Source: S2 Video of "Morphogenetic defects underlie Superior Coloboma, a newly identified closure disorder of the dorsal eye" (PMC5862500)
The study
The authors examine how the dorsal (superior) side of the vertebrate eye takes shape, prompted by patients with gaps in tissues of the superior eye. They image zebrafish, chick and mouse embryos, and in zebrafish they alter signalling pathways that pattern the eye.

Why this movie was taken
It is part of the basic description of early eye development, with no mutation or drug treatment mentioned. One eye of a live Tg(rx3:GFP) zebrafish embryo is shown in lateral view, as a single greyscale panel. The GFP transgene marks the developing eye; brighter grey means more GFP signal. Filming began at 18 hours post fertilization. The printed clock (h:min:s) runs from 0:00:00 to about 6:30:00 over 40 frames, which works out at about 10 min per frame. A scale bar is drawn at lower left, but its length is not given. Dorsal and ventral are not labelled in the frames.

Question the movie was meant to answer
How do the shape of the eye and the arrangement of its cells change during this period, including on its dorsal side, and is there noticeable cell movement or cell death there?

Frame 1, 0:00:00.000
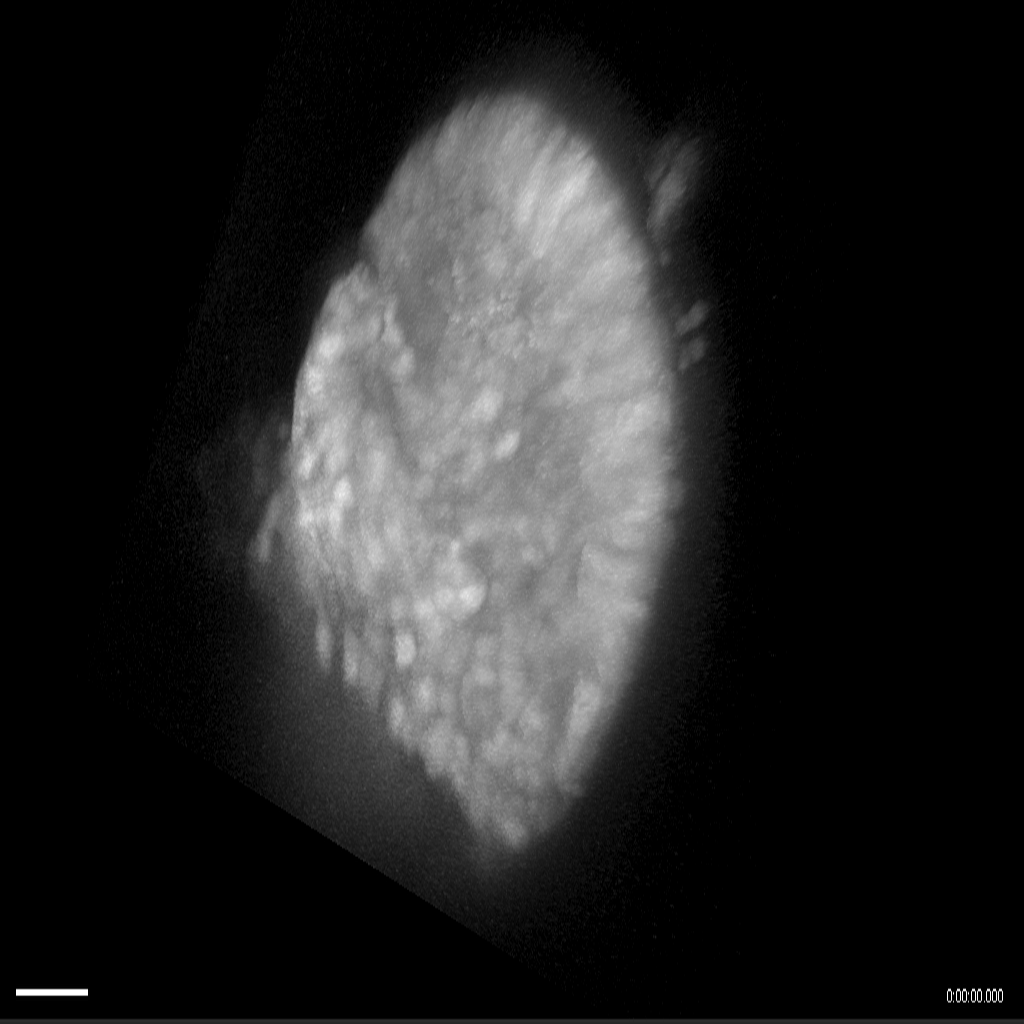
The cells in view are retinal progenitors, marked by the rx3:GFP transgene, and they are folding a flattened optic vesicle into a cup. In zebrafish around 18 hours, the lens-facing layer is known to thicken as a pseudostratified neuroepithelium and bend inward by basal constriction. Cells from the medial layer meanwhile flow around the rim into the retina, and the remaining medial cells flatten into pigment epithelium. The ventral margins later meet at the optic fissure. Less is known about the dorsal side, so the movie asks whether its shape changes through rearrangement, directed migration or cell death.

At the start the eye is still a long, narrow oval, not a round cup. Along one long margin the cells are slender and aligned across the tissue, as expected of a polarised neuroepithelium. Toward the opposite margin they look rounder and more uneven in GFP, perhaps because they are cut end-on, dividing, or still moving in. A notch there leads into a dim cleft between two cell groups, showing that the epithelium is already indented; with dorsal unlabelled, I can't yet say whether this is a fold, the fissure or a dorsal groove. Nothing clearly resembles clustered dying fragments, and a single frame cannot show movement.

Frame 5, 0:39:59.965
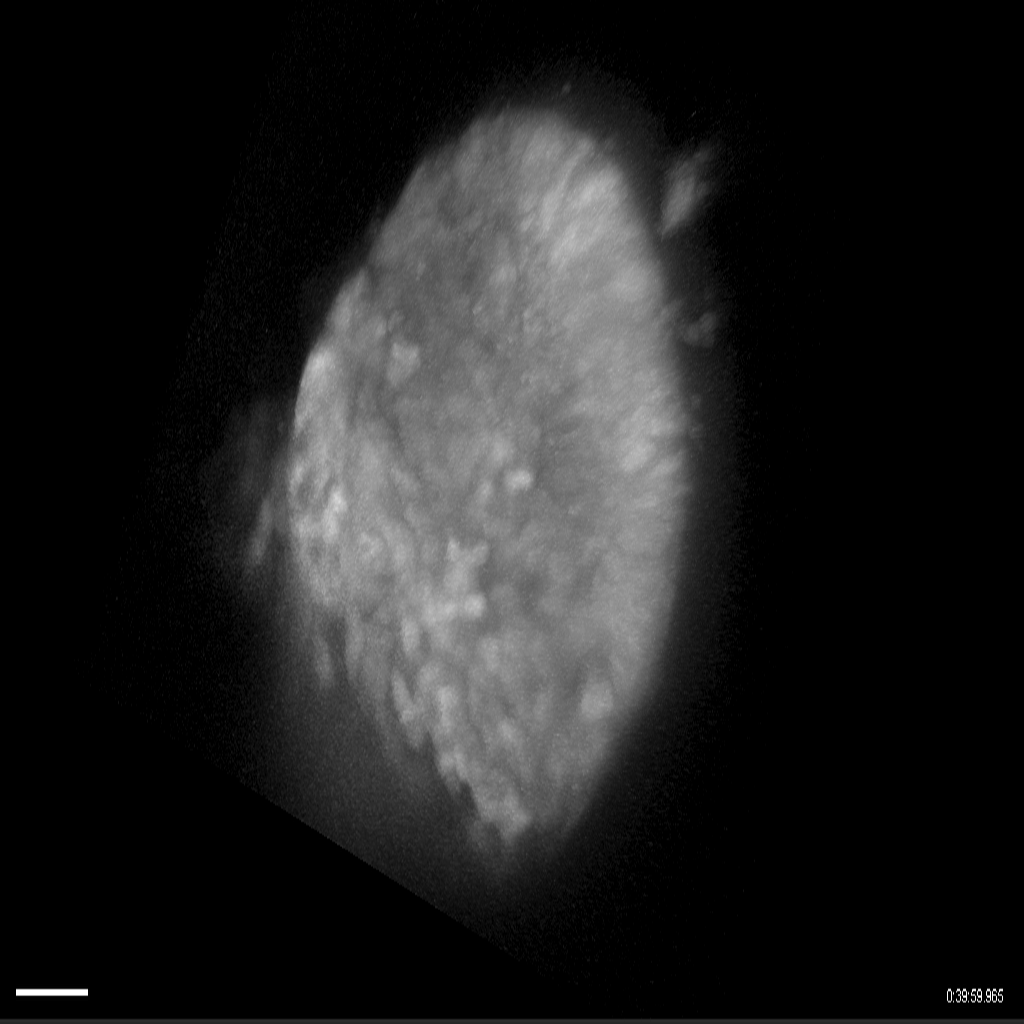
The retinal progenitors are rounding the optic cup while staying a coherent epithelium: the oval becomes slightly shorter and broader over 40 minutes. The clearest local change is at the notch. Its step smooths out over the first 20 minutes, then begins to return by 0:40, while the cleft behind it fades to a seam. Cells there are probably being moved by tissue bending and rim flow, although tilt could also soften the step.

Bright cells beside the cleft change from a slender strip to a compact, rounded profile. A bright central cell moves steadily about half a scale-bar length toward the middle of the eye, roughly twice as far as the broad end draws in. This supports local rearrangement, with cells converging on the centre, and not long-range migration. The opposite margin keeps its slender, aligned cells, so its epithelial polarity seems to persist. No spreading cluster of dying fragments appears, which argues against widespread death shaping this margin so far.

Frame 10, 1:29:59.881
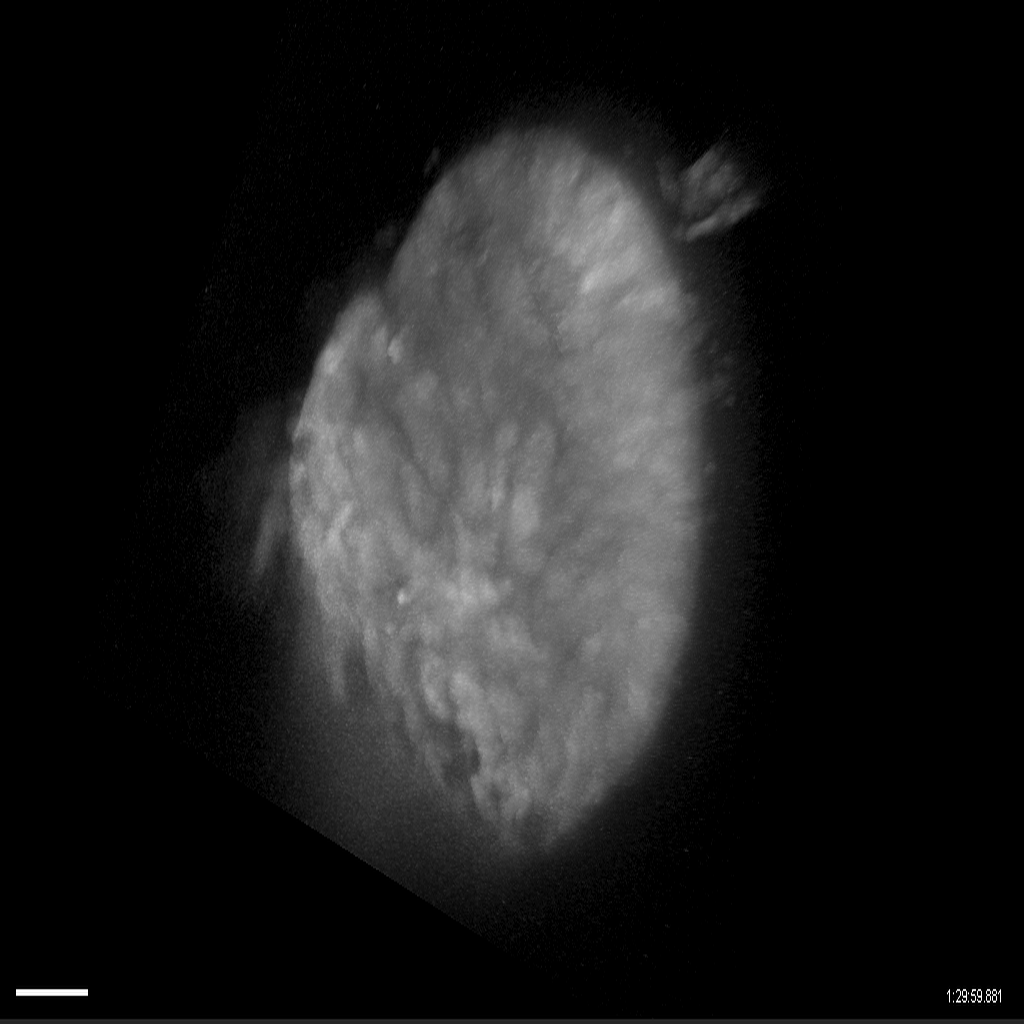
Retinal progenitors at the narrow end begin to stream toward the centre of the eye, the first strongly directed movement in the movie. On the flank away from the notch they advance together along the eye's long axis, by about a third of a scale-bar length in 50 minutes, while a few bright central cells still drift the opposite way, so the two meet near the middle. In other zebrafish work, cells of the hidden medial layer flow round the rim and into the retina, with the strongest dorsal-ventral movement in the ventral eye (PMC4337729). This is probably that flow, although the medial source is out of view.

In the centre, rounded bright profiles give way to slender ones lying roughly along the axis of movement, most clearly after 1:10. Arriving progenitors may be elongating, or turning side-on to view.

The notch sharpens throughout, and by 1:30 it is a distinct indentation with small bright cells at its inner end, so the earlier smoothing was not lasting closure. Near the narrow end, a dark gap opens between cells at the ragged margin. One tiny bright speck appears at 1:30, too little to indicate cell death shaping either indentation.

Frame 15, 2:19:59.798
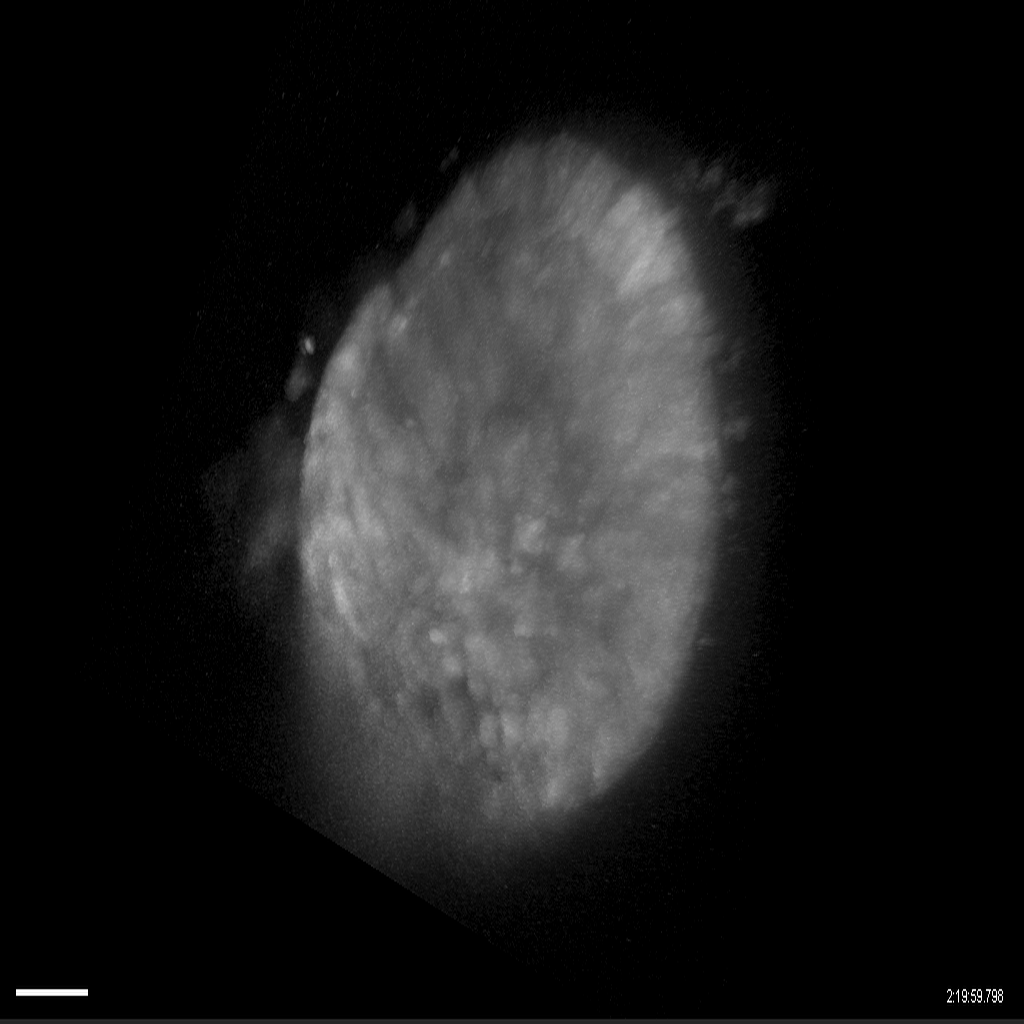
The retinal progenitors are now streaming fastest from the narrow end toward the centre, about half a scale-bar length in 50 minutes. The stream is widest on the flank away from the notch, and neighbours keep their order as they travel, so the epithelium flows as a sheet. Cells at the broad end only shift sideways together, with the outline. The eye shortens while its width barely changes, as expected if rim flow is drawing tissue inward from one end.

The same flow probably remodels the narrow end: the dark gap shrinks to thin slits among rounded cells, and the neighbouring margin becomes smoother, with elongated cells along it. In the centre, the slender profiles become short and compact. Some may be rounding for mitosis, but no division is resolved.

The notch flattens most visibly between 1:50 and 2:00 but still leaves a small step by 2:20, with its bright cells beside the seam. Repeated smoothing and sharpening suggests shifting curvature or tilt, not steady closure. Outside the eye, one GFP-positive cluster beside the broad end scatters, and a few bright specks appear along the notched margin; these could be loose cells or debris, with no widespread death in the retina.

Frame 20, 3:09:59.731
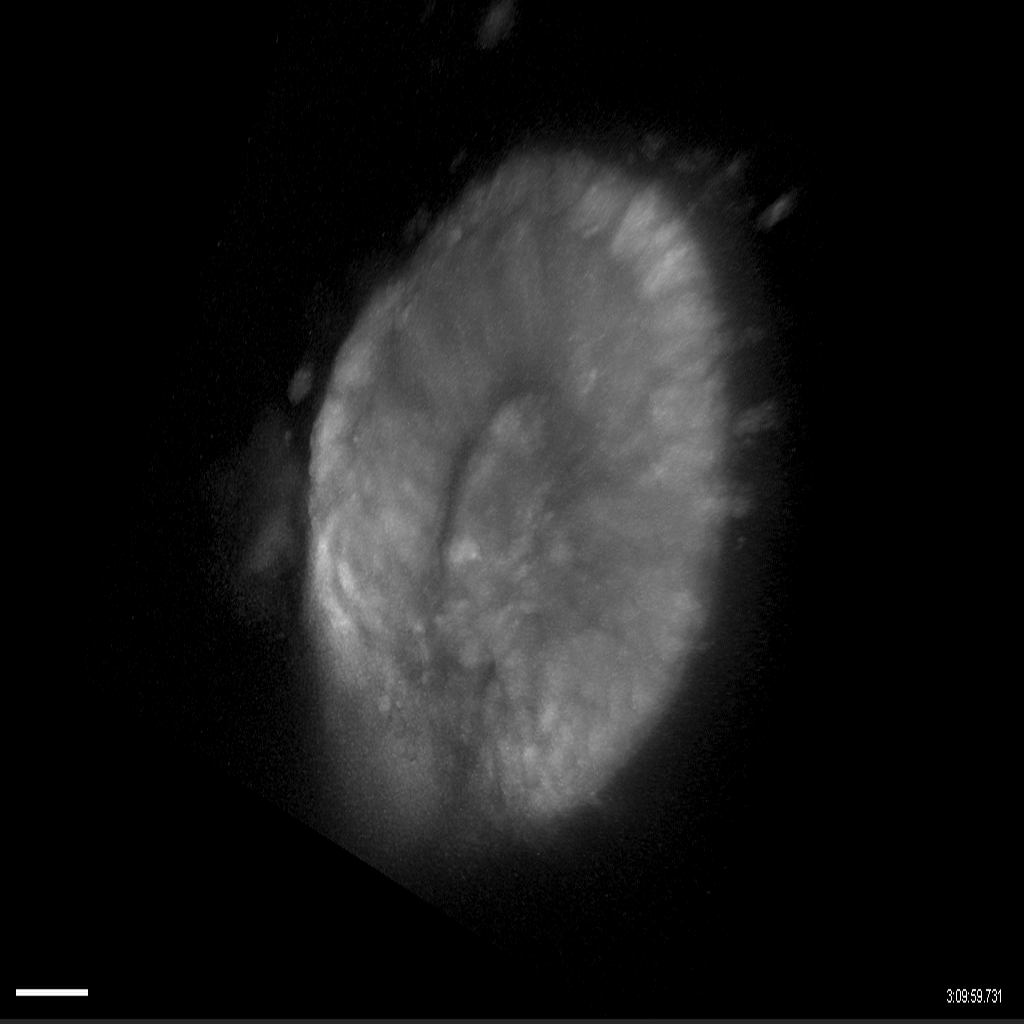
The retina is separating from what is probably the forming lens, as the flat sheet takes on a cup shape around it. A faint edge appears near the centre by 2:30, becomes an arch by 2:40, then deepens and lengthens toward the narrow end as a dark slit by 3:10. GFP is present on both sides, and in older eyes of this transgenic line the lens also carries GFP, so the slit most likely marks the border between retina and lens; a fold of the retina over itself is less likely. Around it, cells line up more clearly in radial columns, as expected if basal constriction draws the epithelium inward.

Progenitors on the flank away from the notch keep streaming from the narrow end toward the centre, so flow and bending act together. The broad end hardly moves along the long axis.

Toward the narrow end, the earlier rounded cells give way to a dim zone roughly continuous with the slit. This could be the beginning of the optic fissure, but without orientation I can't confirm that. The notch becomes nearly level by 3:10, with a faint seam remaining. Outside, GFP-positive cells spread apart and some look elongated, making motile cells more likely than debris. No widespread death appears in the retina.

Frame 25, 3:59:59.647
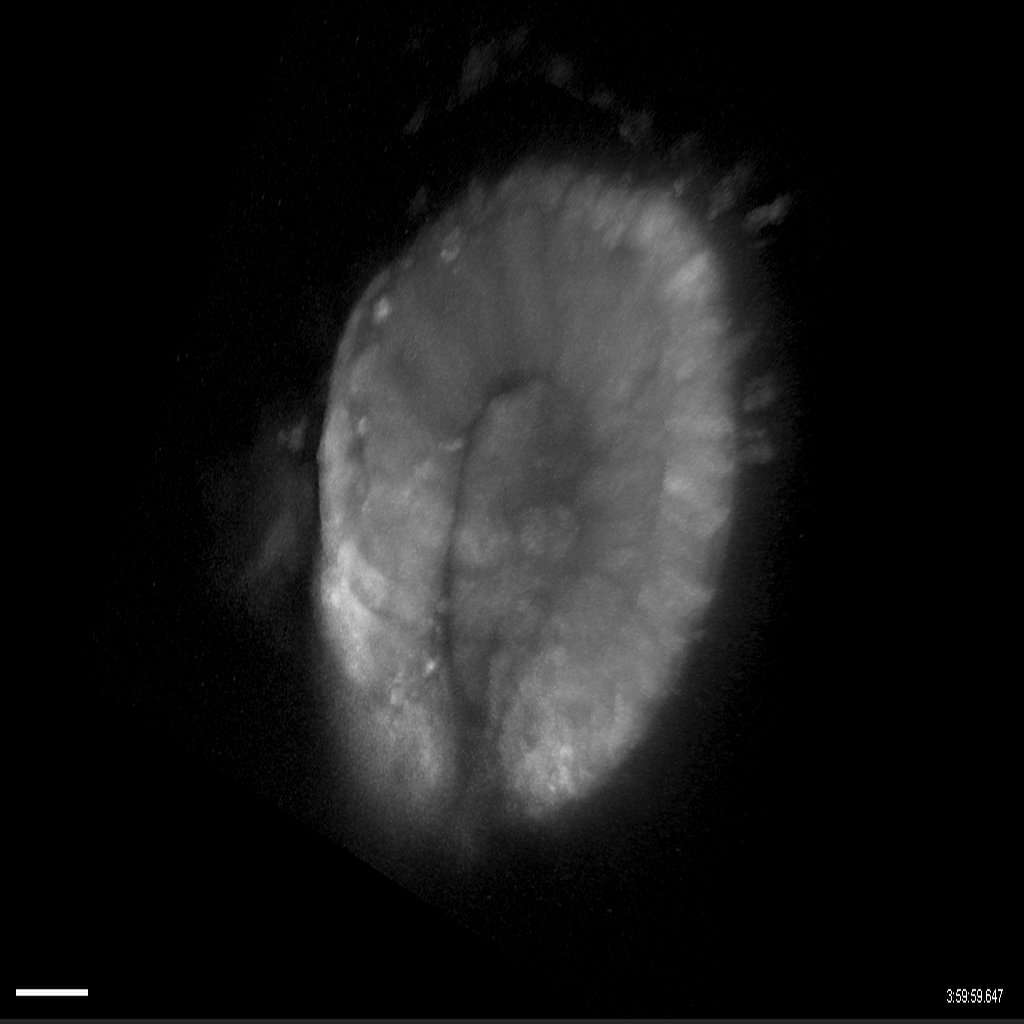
The optic cup is deepening around the probable lens, and the slit beside it now runs into an opening at the narrow end, probably the optic fissure. The slit lengthens toward that end, where the dim zone clears by about 3:40. By 4:00 it separates two retinal lobes. This continuity makes the narrow end probably ventral and the broad end dorsal. The two lobes are being built by different movements: in the lobe away from the slit, progenitors keep streaming dorsally from the fissure, while in the lobe beside the slit they shift mainly inward, toward the cup. Rim flow from both sides could shape the opening this way.

Inside the slit, ragged bright cells give way to a smoother, dimmer surface, as expected if the lens is becoming a compact body.

The dorsal outline stays rounded, but among its radial columns one dark line becomes stronger near the outer margin by 3:40 to 4:00, and the cup edge below it turns from a smooth arch into a slight corner. In older eyes of this line, a groove called the superior ocular sulcus occupies this place, opposite the fissure. This could be its beginning, though a border between columns would look similar. The dorsal cells themselves barely move. The early side notch is now level.

Small bright bodies near the fissure and along the once-notched margin could be rounded or dying cells, but they are sparse. Outside, more GFP-positive cells form a loose arc around the dorsal end, probably migratory mesenchyme, possibly neural crest.

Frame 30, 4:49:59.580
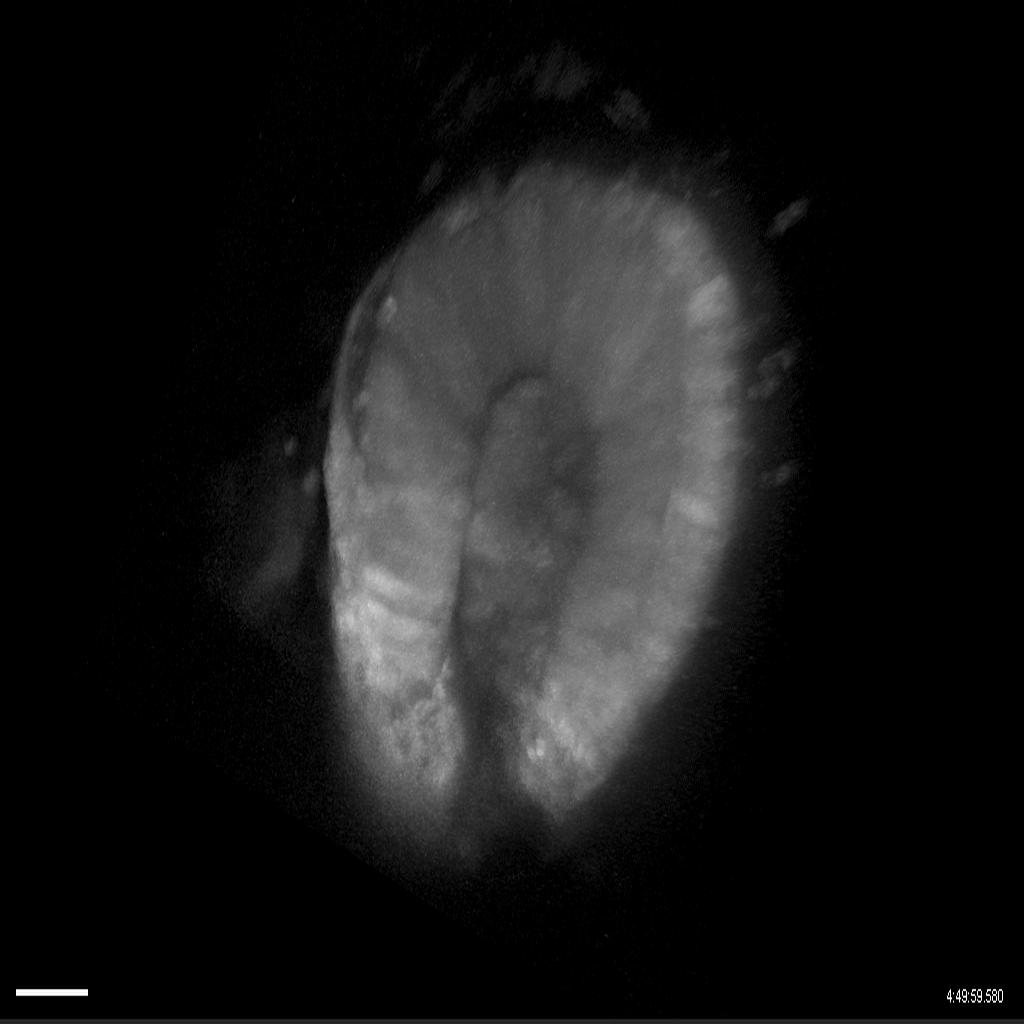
The retina is resolving into a horseshoe around the probable lens, open at the probable fissure. The outer outline barely changes, so most of the remodelling is internal. The lobe across from the slit gains a clearer inner edge, so the slit now reads as one side of the cup mouth. Rounded profiles inside the cup break up by about 4:20 and leave a dimmer, smoother oval, probably the lens surface, which carries weak GFP in this line.

The fissure gap darkens, and it widens only toward its outer mouth, with no sign of its lips fusing. Progenitors in the lobe across from the slit are still moving dorsally, while those beside the slit shift inward and become bright stripes from outer margin to cup, suggesting that they are joining the radial epithelium. A thin outer layer stands apart along the once-notched margin, possibly flattening pigment epithelium.

The dorsal end keeps its radial columns and hardly moves. The dark line above the cup edge stays in the same place but is fainter, so a groove there remains uncertain, and no clustered death appears. Bright specks at the fissure lips flicker and stay few, while the surrounding GFP-positive cells keep shifting position.

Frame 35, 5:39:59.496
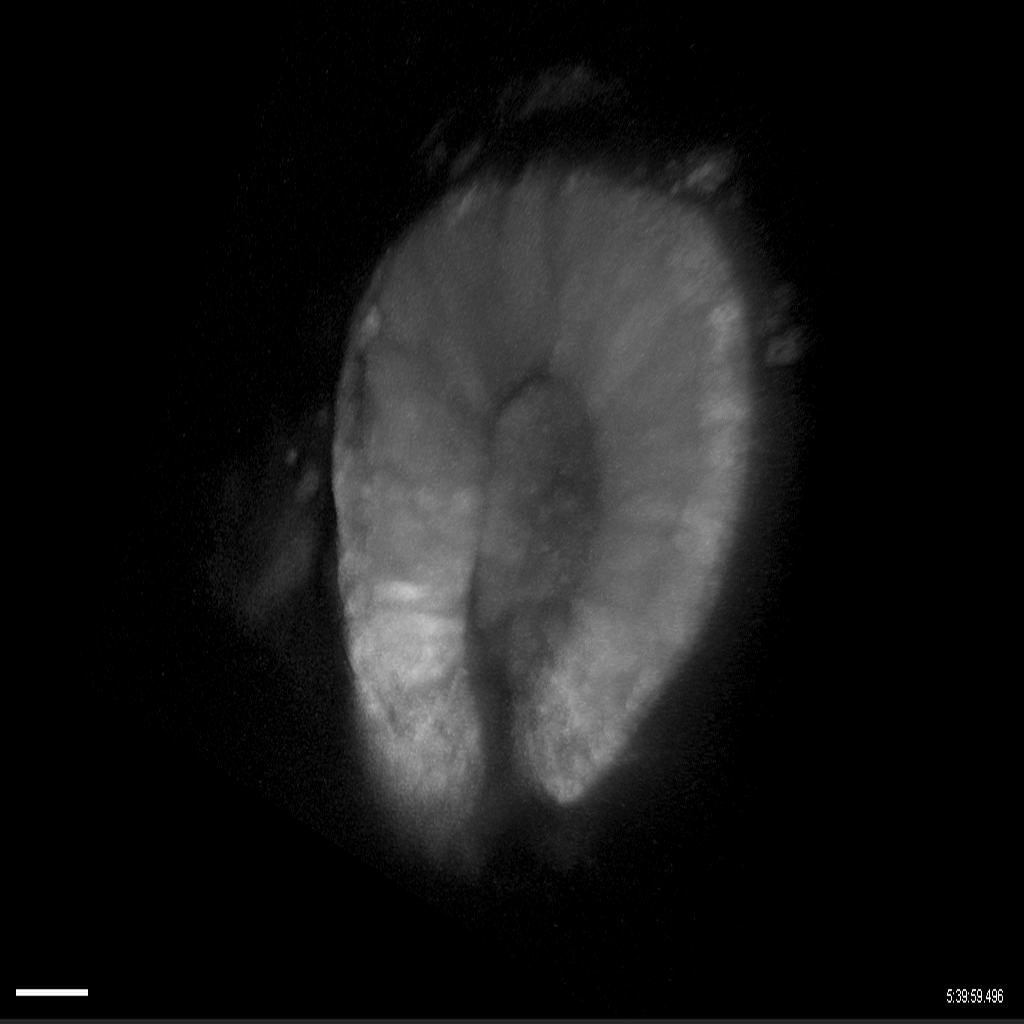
The retinal lobes are wrapping more closely around the lens, and the inner part of the fissure narrows slightly, by 5:10, before holding open. Up to then the lip beside the slit advances while the other stays in place; afterwards both shift together, so the gap keeps its width and there is no fusion. Continued rim flow probably drives the early narrowing. A smooth oval now stands out inside the cup, probably the lens, with its ventral edge separated from the fissure from about 5:20.

At the dorsal end, the dark radial line sharpens from about 5:10 and becomes continuous across much of the epithelium, meeting a small peak in the cup's edge. Its fixed place opposite the fissure, where older eyes of this line carry the superior ocular sulcus, makes a narrow dorsal groove more likely than a chance alignment of cell borders. Cells on either side move little, so no directed stream forms it here.

Along the once-notched margin, the outer layer presses closer to the retina, consistent with flattening pigment epithelium. Specks at the fissure lips vanish within a frame or two, and no dorsal cluster of dying cells appears. GFP-positive cells outside gather closer to the dorsal shoulder.

